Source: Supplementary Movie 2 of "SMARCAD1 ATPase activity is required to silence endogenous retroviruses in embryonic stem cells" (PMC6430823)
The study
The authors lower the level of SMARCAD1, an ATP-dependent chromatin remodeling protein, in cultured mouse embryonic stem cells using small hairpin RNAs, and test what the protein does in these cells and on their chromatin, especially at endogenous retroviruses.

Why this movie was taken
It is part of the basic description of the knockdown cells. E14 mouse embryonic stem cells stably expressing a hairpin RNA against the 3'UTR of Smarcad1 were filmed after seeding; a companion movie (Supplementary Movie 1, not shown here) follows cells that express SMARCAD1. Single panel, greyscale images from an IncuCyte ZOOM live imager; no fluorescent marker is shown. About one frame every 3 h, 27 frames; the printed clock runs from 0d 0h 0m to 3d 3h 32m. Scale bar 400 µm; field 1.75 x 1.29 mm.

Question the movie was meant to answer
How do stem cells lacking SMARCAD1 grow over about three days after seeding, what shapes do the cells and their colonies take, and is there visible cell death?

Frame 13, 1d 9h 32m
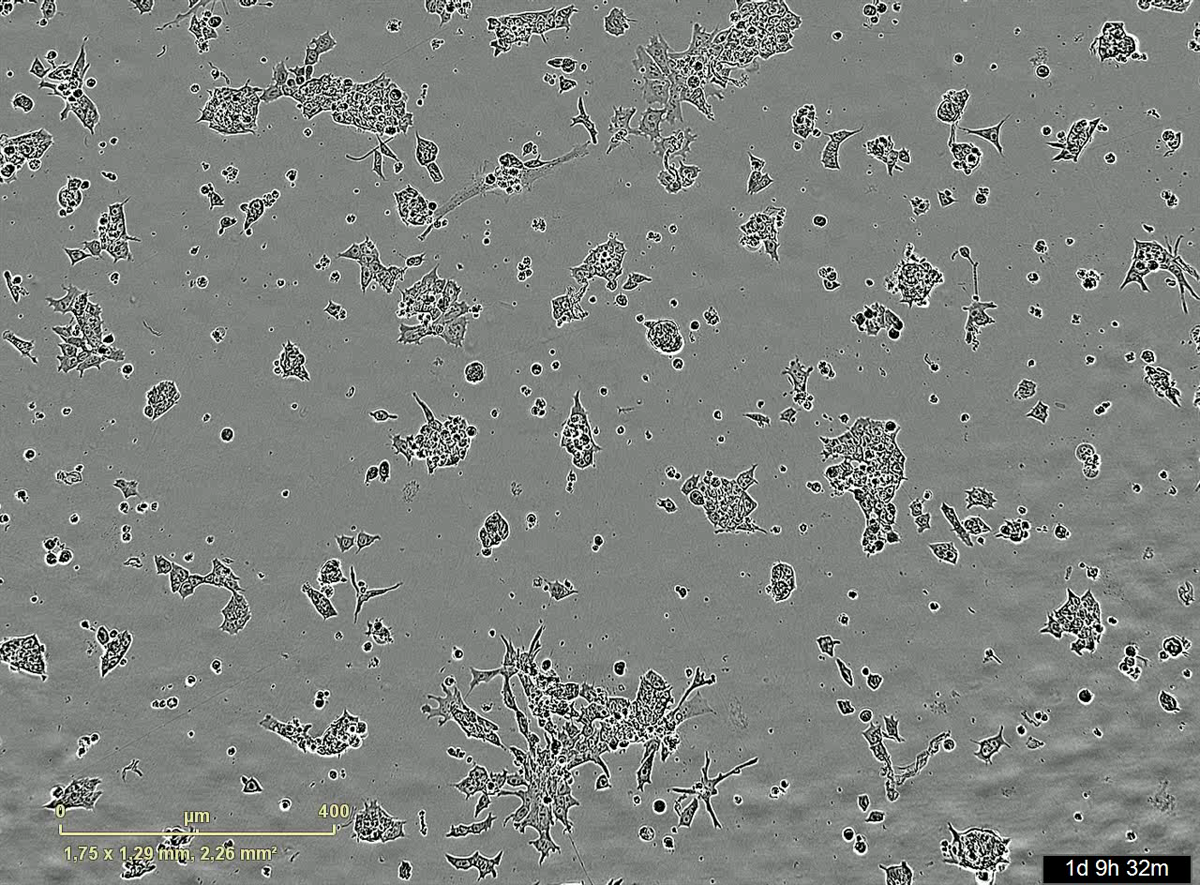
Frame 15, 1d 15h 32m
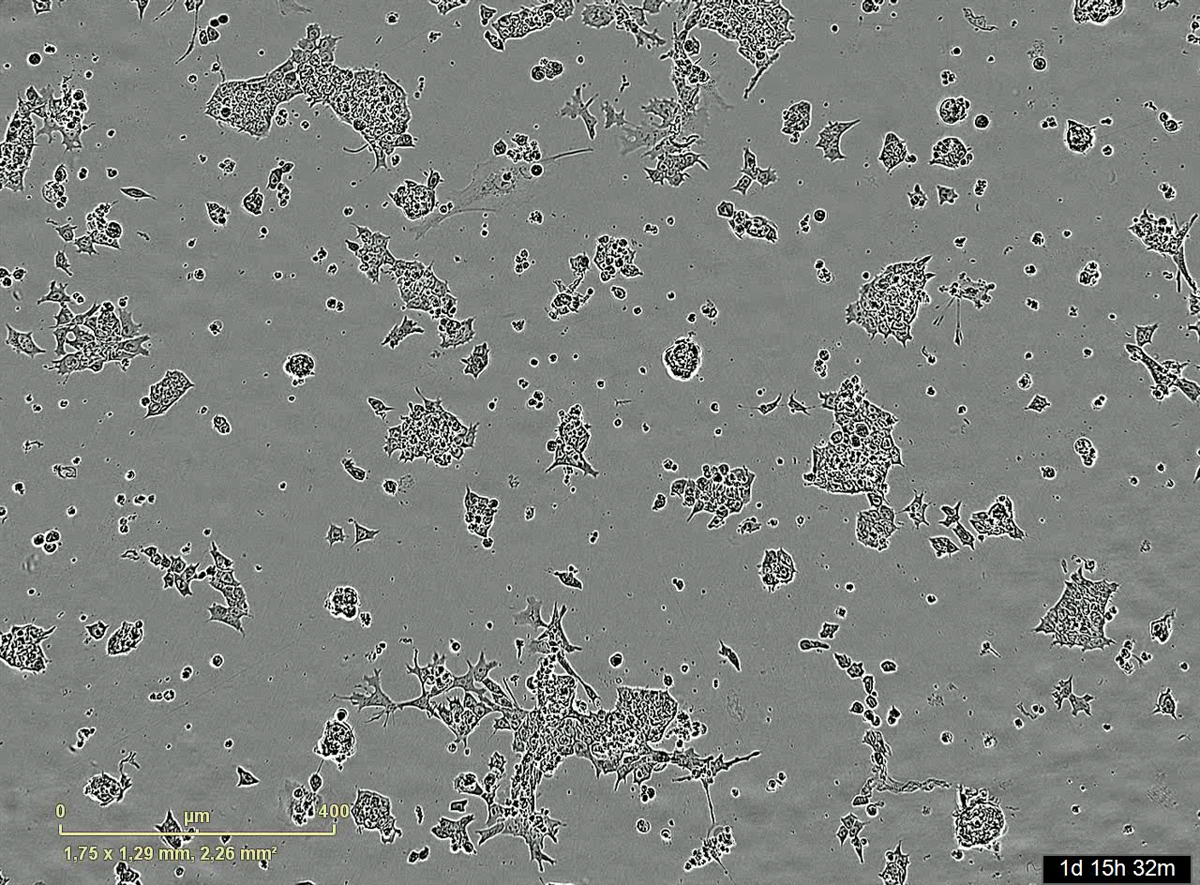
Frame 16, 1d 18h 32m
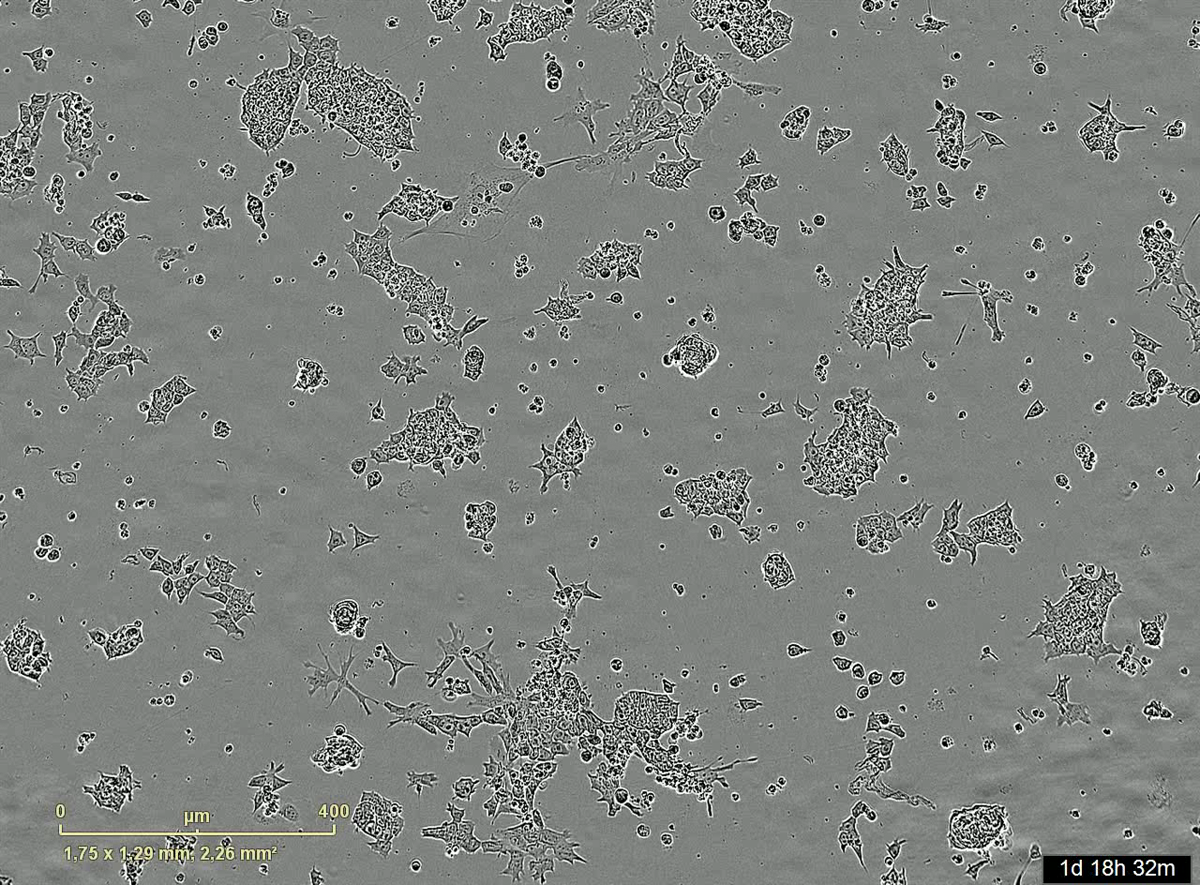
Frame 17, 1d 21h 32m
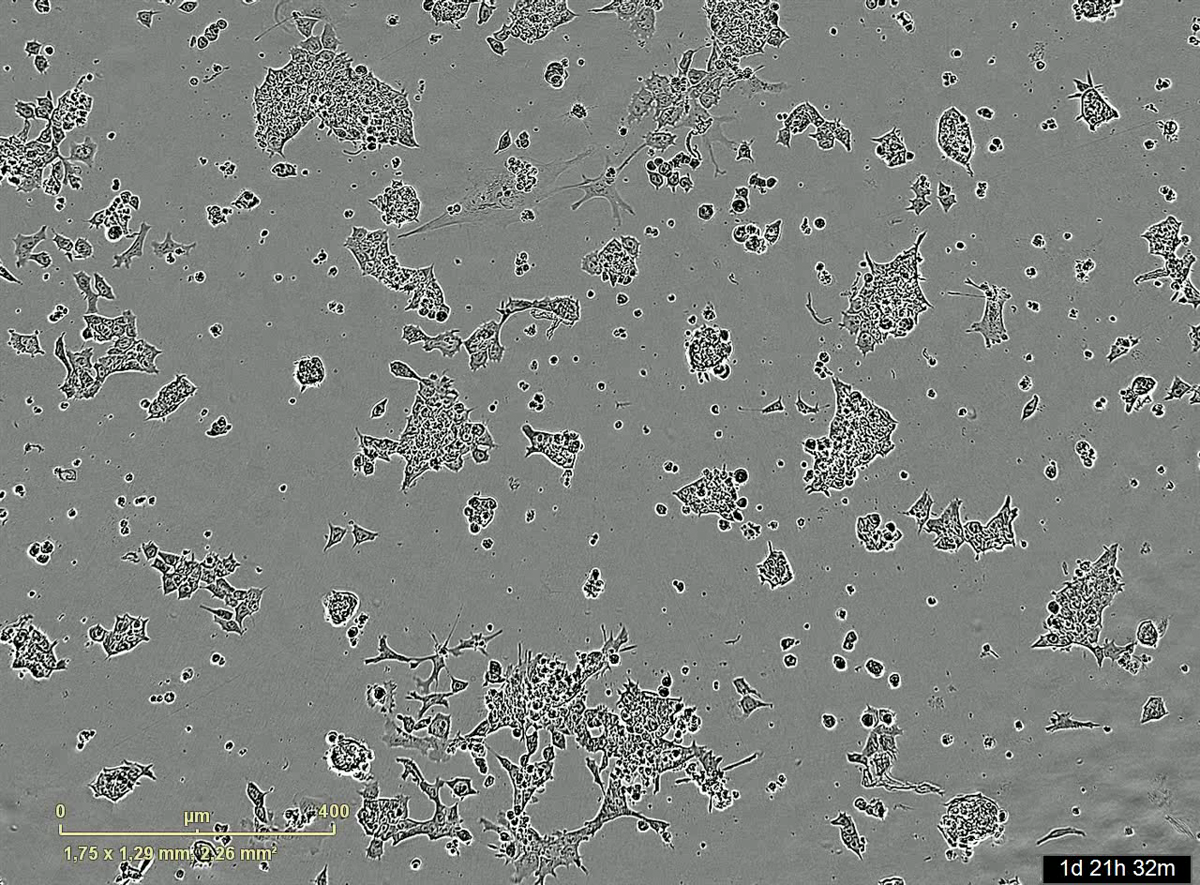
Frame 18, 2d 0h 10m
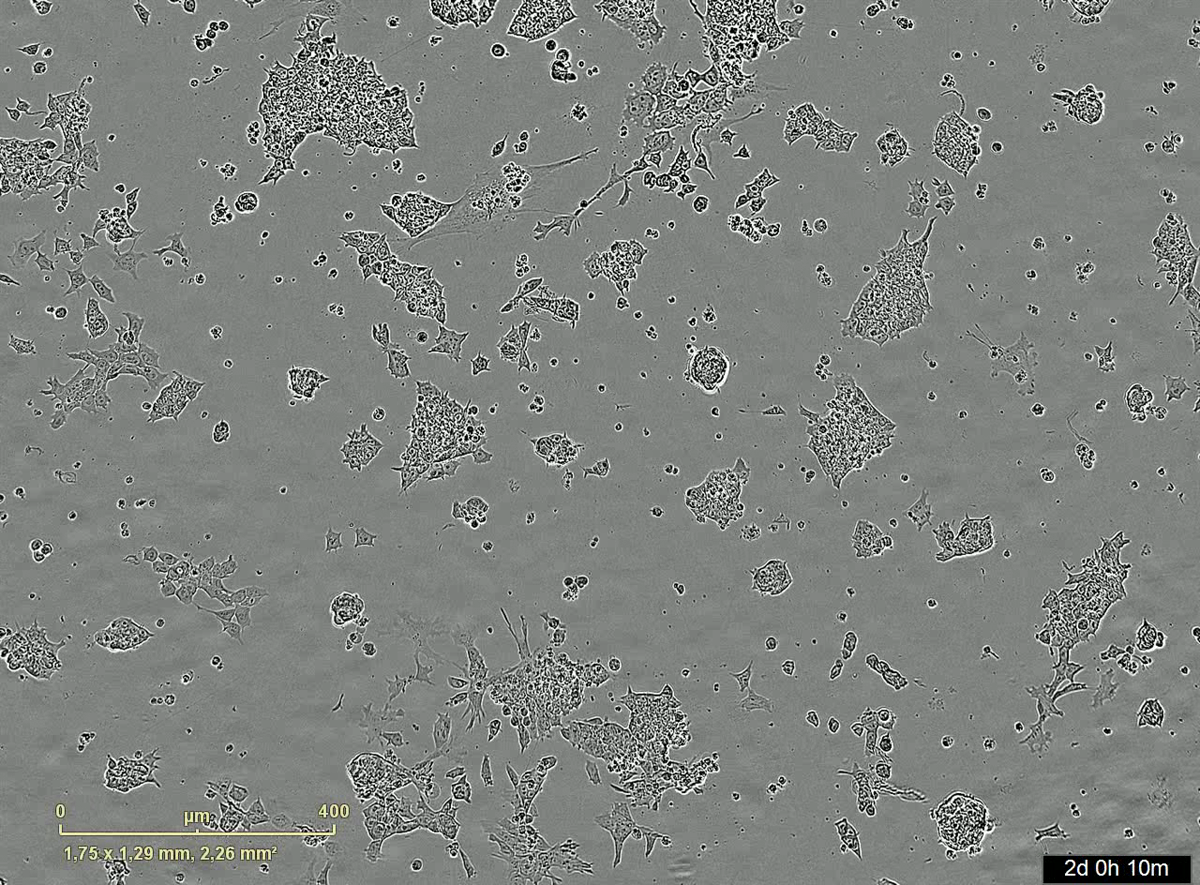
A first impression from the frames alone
Knockdown colonies stay in a fluid-like state, fusing, splitting, doming and re-spreading within single 3 h intervals. Seen: colonies join and part repeatedly. The 250 µm chain forms and breaks between 1d 21h and 2d 0h. The right-of-centre chain forms by 2d 12h, thins to necks at 2d 15h and re-broadens by 2d 21h. Known: naive mouse stem cells usually settle into cohesive domes, as the control does according to the notes. Inference: cohesion, cortical tension and substrate grip sit near balance after knockdown, so small fluctuations tip colonies either way. The phenotype may therefore be a high turnover of contacts and not simply flatness. Single fields and prior cell heterogeneity are alternatives.

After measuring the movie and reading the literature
Knockdown stem cell colonies join, part, stay ragged
In one filmed field, mouse stem cell colonies with little SMARCAD1 join, part and change outline between frames three hours apart, but colonies in the control field also join and part, and once crowding or outline raggedness is matched no clear excess is shown, so this mostly looks like the already reported failure to form compact round colonies.

The tests that would decide the first reader's idea cannot be run: there are no replicate wells, rescue, short intervals, or adhesion and myosin labels. What follows concerns one knockdown and one control field.

Knockdown colonies do join and part. At three hand-checked sites, a cell bridge in the lower-centre group forms by 1d 21h and is gone by 2d 0h; small colonies on the right condense and re-spread; the right-of-centre chain is bridged at 2d 12h, pinched at 2d 15h, rejoined and then broad. A stage shift of about 105 px affects both wells and was removed. The 'doming' is weaker: contrast dips across the field at 2d 0h, apparent area follows contrast, and height cannot be read.

Control colonies also fuse and part. Unmatched, the knockdown has more of both: fission in 43 of 679 colony-steps against 29 of 851, ratio 1.86 (1.17-3.30), and fusion ratio 1.67 (1.16-2.37). But it is denser. At matched confluence fusion is not higher (0.91, 0.67-1.22) and fission is 40 of 908 against 22 of 619, ratio 1.24 (0.81-2.10); another segmentation gives 1.52 (0.94-2.74). Fused bodies split at the next frame in 18 of 63 against 11 of 43 cases. A fission excess is neither shown nor excluded.

Outlines change more in the knockdown overall (overlap 0.66 against 0.77). Among colonies of solidity 0.7-0.88 the two fields agree: 0.640 in 180 knockdown and 0.642 in 118 control colony-steps. Against this, knockdown colonies of solidity 0.88-0.94 are less stable (0.71 against 0.76), and the most ragged class has only three control steps. So raggedness and crowding account for much, not demonstrably all, of the difference. Which causes which is untested, as is any role for tension or adhesion.

The paper already shows the ragged phenotype. Supplementary Fig. 1d-e, enlarged in a check, has spread, weakly alkaline-phosphatase-positive cells, and eccentricity that stays high in two lines while controls round up; the review file calls the cells flattened. Joining and splitting are not counted in the parts read. Loose, flat, less circular mouse stem cell colonies are also known after Grhl2 loss, and E-cadherin-null cells lose cohesion. What is left as new is a possible modest fission excess that needs replicate, density-matched, rescued wells.

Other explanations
1. Cohesion, cortical tension and grip near balance with a specific rise in contact turnover (first reader): about 0.12. Required tests that cannot be run: adhesion/myosin readout, replicate wells, 10 min sampling, rescue. For: fission ratio 1.86-1.91 unmatched (43/679 v 29/851), 1.24-1.52 matched; join-pinch-rejoin at 3 hand-checked sites; less stable outline at solidity 0.88-0.94. Against: no fusion excess at matched confluence; no clear excess of splitting after fusion; equal turnover at solidity 0.7-0.88 (180 v 118). Matched intervals are wide and do not exclude a doubling of fission.
2. Well or seeding difference independent of SMARCAD1: about 0.25 as a contributor, not exclusive. For: the KD field starts with clumps and spread cells and is denser (13.8% v 10.1% covered at f1), one field each. Against: the eccentricity difference appears in two lines with two hairpins, triplicate wells.
3. Focus/contrast or segmentation artefact: certain as a contributor at f17-19 and in contact calls; under 0.1 as the whole explanation, since bridges visibly form and part.
4. Stage shift: real at f19-20 and f22-23, absent at f17-18, registered out.

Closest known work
Nearest: PMC6430823 (source; passages and figures opened): same cells and ragged-colony phenotype as population eccentricity over time; differs in not counting joining or parting. PMC10513505 (passages opened): Grhl2-KO mES cells form flatter, loose, less circular colonies with poorly defined edges, lower Cdh1 and slower growth; same kind of colony phenotype, different gene, no fusion/fission rates in the passages read. PMC3136471 (passages opened): E-cadherin-null mES cells, single-cell morphology with altered adhesion/motility transcripts; more extreme, different gene. PMC10929159 (opened by keyword, no match). PMC7594744 (passages opened; abscission, not colony turnover). Search results only, not opened: PMC8349555, PMC11839162, PMC10530723, PMC3925315, PMC1762325, PMC4110749. Left as new: only event counts in one field per condition, with no established excess.

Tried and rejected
Raw frame correlation for drift was useless; texture registration used instead. Two scripts failed or gave no output, replaced. Unaligned overlap showed no difference (0.63 v 0.63), as whole-colony movement dominated. The earlier broad statement that similarly ragged control colonies change 'just as much' is narrowed: it holds at solidity 0.7-0.88, is untestable below 0.7 and fails at 0.88-0.94. The lag-1 correlation of solidity changes (-0.42 KD, -0.25 control) would fit more back-and-forth change in KD, but measurement noise alone pushes it towards -0.5, so it was not used. Late KD fission calls involve near-confluent merged objects and are unreliable. Fission by solidity is partly circular and is not used as evidence for the main account.

